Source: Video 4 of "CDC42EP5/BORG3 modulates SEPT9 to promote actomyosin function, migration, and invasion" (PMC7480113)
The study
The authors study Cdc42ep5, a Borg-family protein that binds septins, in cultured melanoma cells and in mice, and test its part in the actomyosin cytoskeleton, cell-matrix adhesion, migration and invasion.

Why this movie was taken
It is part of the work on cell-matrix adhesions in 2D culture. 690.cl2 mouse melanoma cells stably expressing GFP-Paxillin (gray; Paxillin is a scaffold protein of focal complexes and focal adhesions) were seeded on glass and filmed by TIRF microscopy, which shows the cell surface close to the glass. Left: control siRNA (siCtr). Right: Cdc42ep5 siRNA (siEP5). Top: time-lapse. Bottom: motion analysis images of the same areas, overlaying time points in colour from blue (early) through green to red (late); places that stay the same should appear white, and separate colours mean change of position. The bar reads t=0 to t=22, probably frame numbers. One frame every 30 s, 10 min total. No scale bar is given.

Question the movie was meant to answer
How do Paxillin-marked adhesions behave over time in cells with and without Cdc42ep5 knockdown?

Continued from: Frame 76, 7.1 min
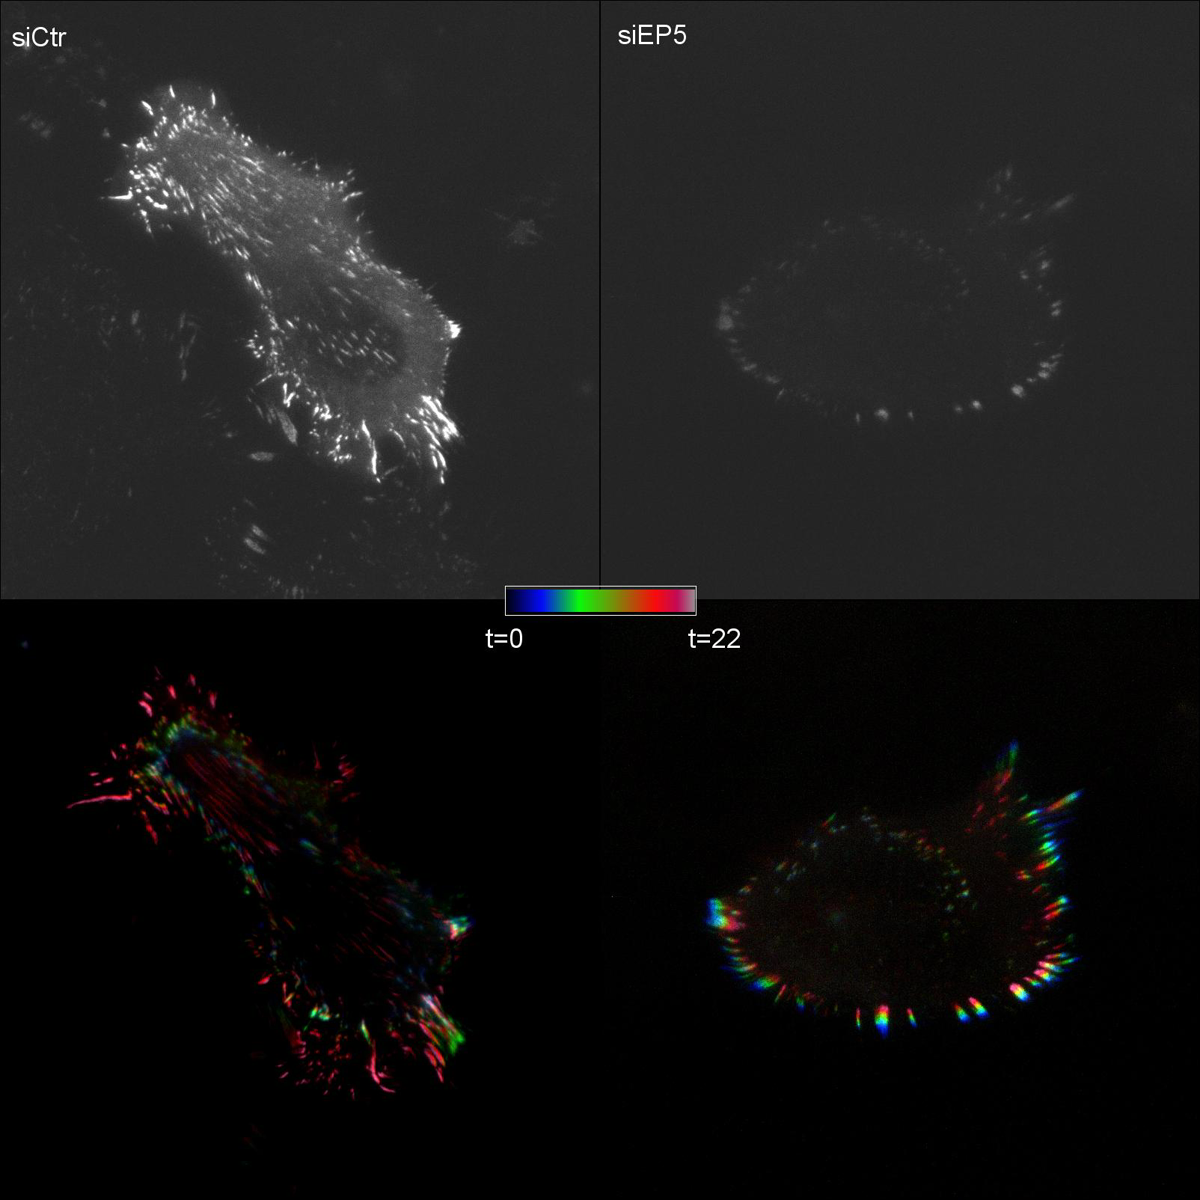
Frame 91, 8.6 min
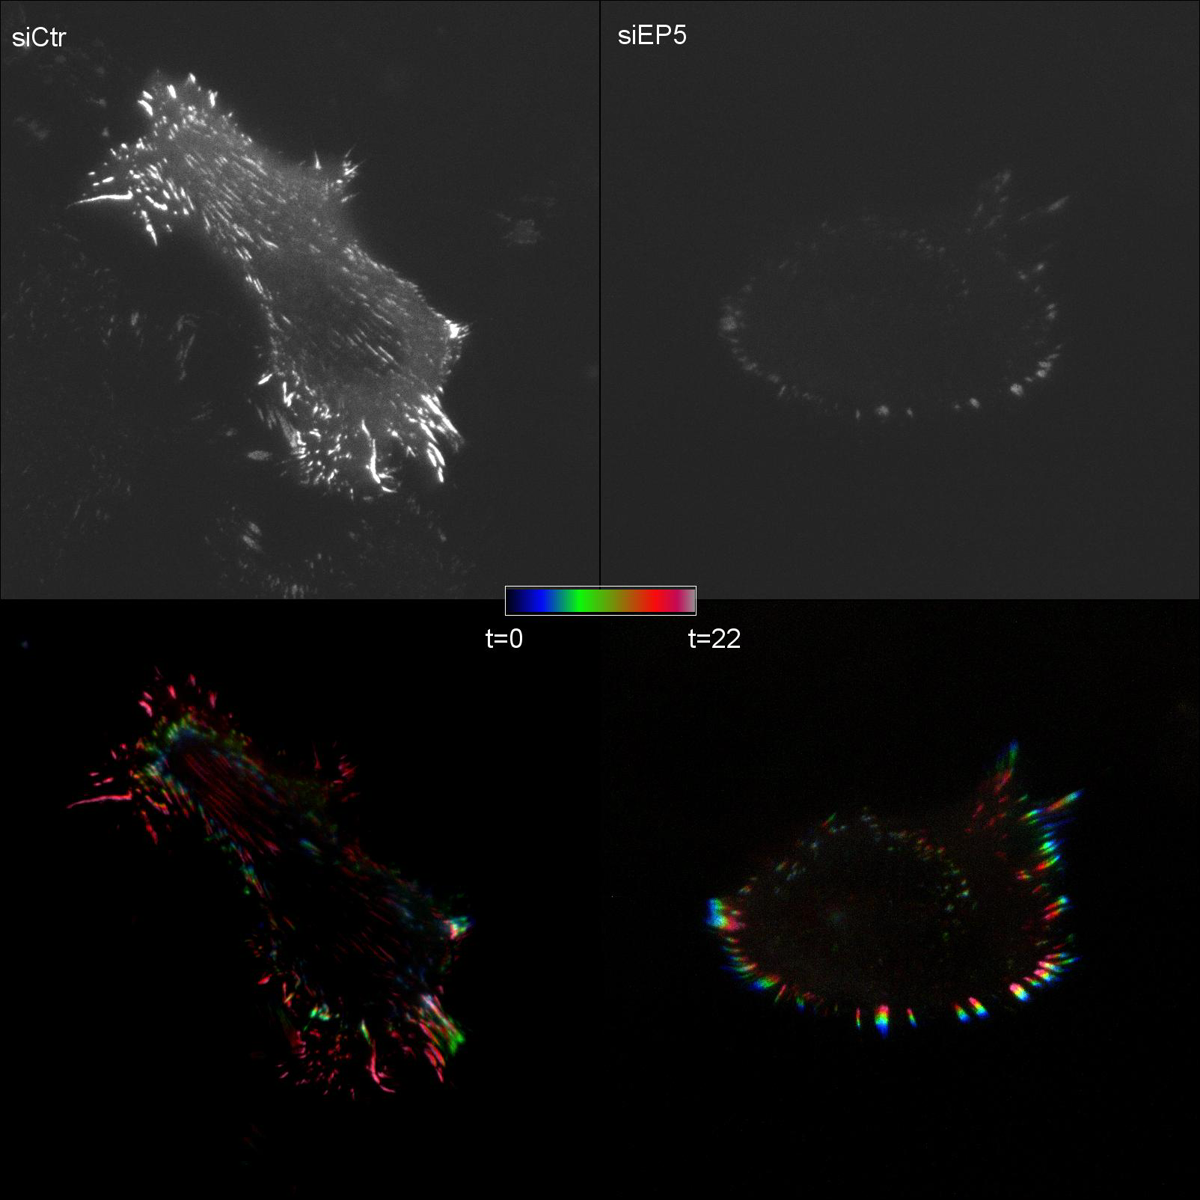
The control cell is now consolidating its new ground, keeping some contacts and discarding others. At the arm tip a Paxillin spike lengthens throughout, to more than twice its length at 7.1 min, with elongating streaks fanning out beside it. Along the lower margin, scattered puncta multiply into a dense field as the edge advances. The compact body corner also sprouts fine outward spikes by 8.6 min. The puncta at the waist largely disappear, so that protrusion probably failed to stabilise. On the arm's flank the spikes persist while the smooth margin beside them draws in, as expected if contraction pulls against anchors that hold.

Beneath the cell, the parallel streaks last and those under the body lengthen into finer lines. Their persistence over 1.5 min supports adhesions growing along tensed actin bundles rather than a passing change in focus.

The knockdown cell's plaques creep further inward, now fastest on the side of its projection, where several dim. Within the retreating projection, however, small Paxillin contacts multiply and brighten. This may be rim membrane re-anchoring behind a failed edge, and it shows that the knockdown cell can still assemble adhesions. None forms outside its margin, so the contrast comes from the control cell's outward assembly and maturation.

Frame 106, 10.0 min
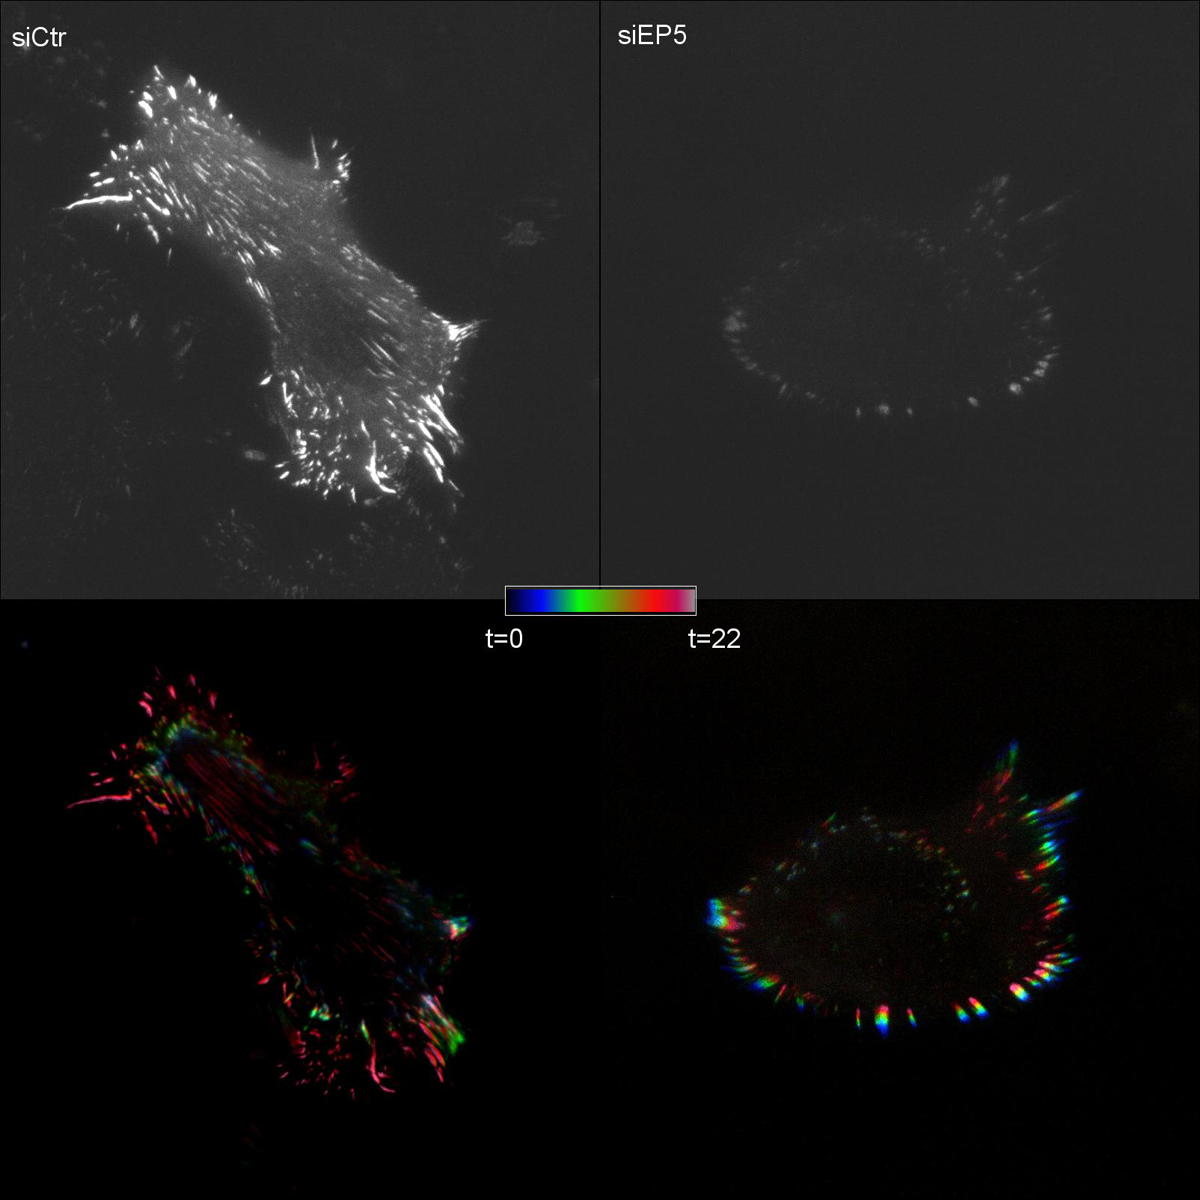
The control cell is now reinforcing the contacts it recently built more than gaining ground. At the arm tip and in the lower-margin field, Paxillin puncta become thicker, longer streaks, and the long arm-tip spike extends until about 9.5 min and thickens. The compact body corner sends its fine spikes further out, and the flank draws in more deeply between its anchors. Streaks near the waist also thicken, while some fine ones beneath the body fade. This selective survival suggests that only contacts well coupled to tensed actin mature, though neither force nor actin is seen here.

The knockdown cell keeps retracting. Plaques on its projection side slide as fast as at any time, those along the bottom more slowly, and contacts within the projection continue to brighten. One bottom plaque is lost while others keep their signal, so this is selective turnover rather than general dimming. Over ten minutes its rim adhesions mostly slid inward and few lengthened, with new ones only inside the old margin, whereas the control cell formed, lengthened and anchored new ones. Cdc42ep5 probably supports this anchorage and maturation, perhaps through septin-organised actomyosin, but with one main cell per condition, GFP-Paxillin level or starting shape could contribute.

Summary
Melanoma cells grip glass through integrin adhesions, where Paxillin helps link receptors to actin. Small contacts are generally thought to either disassemble or lengthen as myosin II pulls on them.

The control cell began elongated, with Paxillin clusters along its margins. By 2.9 min spikes extended from its lower body and contacts multiplied at the arm tip. By 5.7 min the arm's flank, which had bulged and withdrawn repeatedly, carried puncta, while the lower corner had aligned streaks. Around 6.2–7.1 min, parallel streaks appeared beneath the cell as both ends advanced. By 10.0 min many were longer and thicker, and the flank was concave between anchors, which suggests contraction against firm attachment.

The knockdown cell kept mostly small peripheral plaques, which slid inward at the bottom and both sides until its gripped width had shrunk by about an eighth. Some plaques dimmed and others brightened, so bleaching alone does not explain the change. Its upper projection retreated, fastest around 4–6 min, while new puncta formed inside it and in an inner arc, and a few streaks lengthened. Septin-organised actomyosin probably supports anchorage and maturation, but actin, septins and force were not imaged.

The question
Control adhesions turn over and mature: new ones form beyond the old margin, some disappear, and others lengthen into streaks. Several anchors on the body hold their place, though some on the arm slide too. Knockdown rim adhesions mostly persist as small plaques that slide inward. New ones form, but fewer and only behind the old margin, and elongation is limited to a few streaks. The 0.0, 5.7, 7.1 and 10.0 min frames show this best. The motion maps agree: control signal at the advancing ends is mostly late, while knockdown plaques leave continuous early-to-late tracks pointing inward, with late contacts inside the projection.

The movie answers clearly for these two cells but only partly for the effect of Cdc42ep5. It shows one main cell per condition, with different shapes and Paxillin signals and no rescue.

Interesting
1. Many parallel streaks appear under the control cell within about a minute (6.2–7.1 min). A contractility pulse could reinforce many sites together, or the membrane could settle onto the glass. I am confident of the event, less so of its cause. TIRF with a membrane marker and a RhoA or myosin reporter, with and without myosin inhibition, would separate these.

2. Smooth bulges pass from the arm's flank toward the body, reaching the waist about every 1.4 min (0.6, 2.0 and 3.4 min). The later one at 5.7 min leaves lasting contacts. Repeated ruffling may probe the glass until integrins engage. I am moderately sure, as blebs remain possible and three rounds are few. F-actin and membrane imaging, with Arp2/3 inhibition, would test it.

3. Knockdown plaques survive for minutes while sliding, yet the inner arc stays still. The cell may still contract, with integrin–matrix bonds slipping or weak reinforcement. In fibroblasts, an integrin mutation that weakens Paxillin retention makes adhesions slide inward with the actin flow, and restoring the link stops it (PMC8007706). Sliding here is clear, its mechanism is not. Traction microscopy, Paxillin photobleaching and rescue with septin-binding-deficient Cdc42ep5 would help.

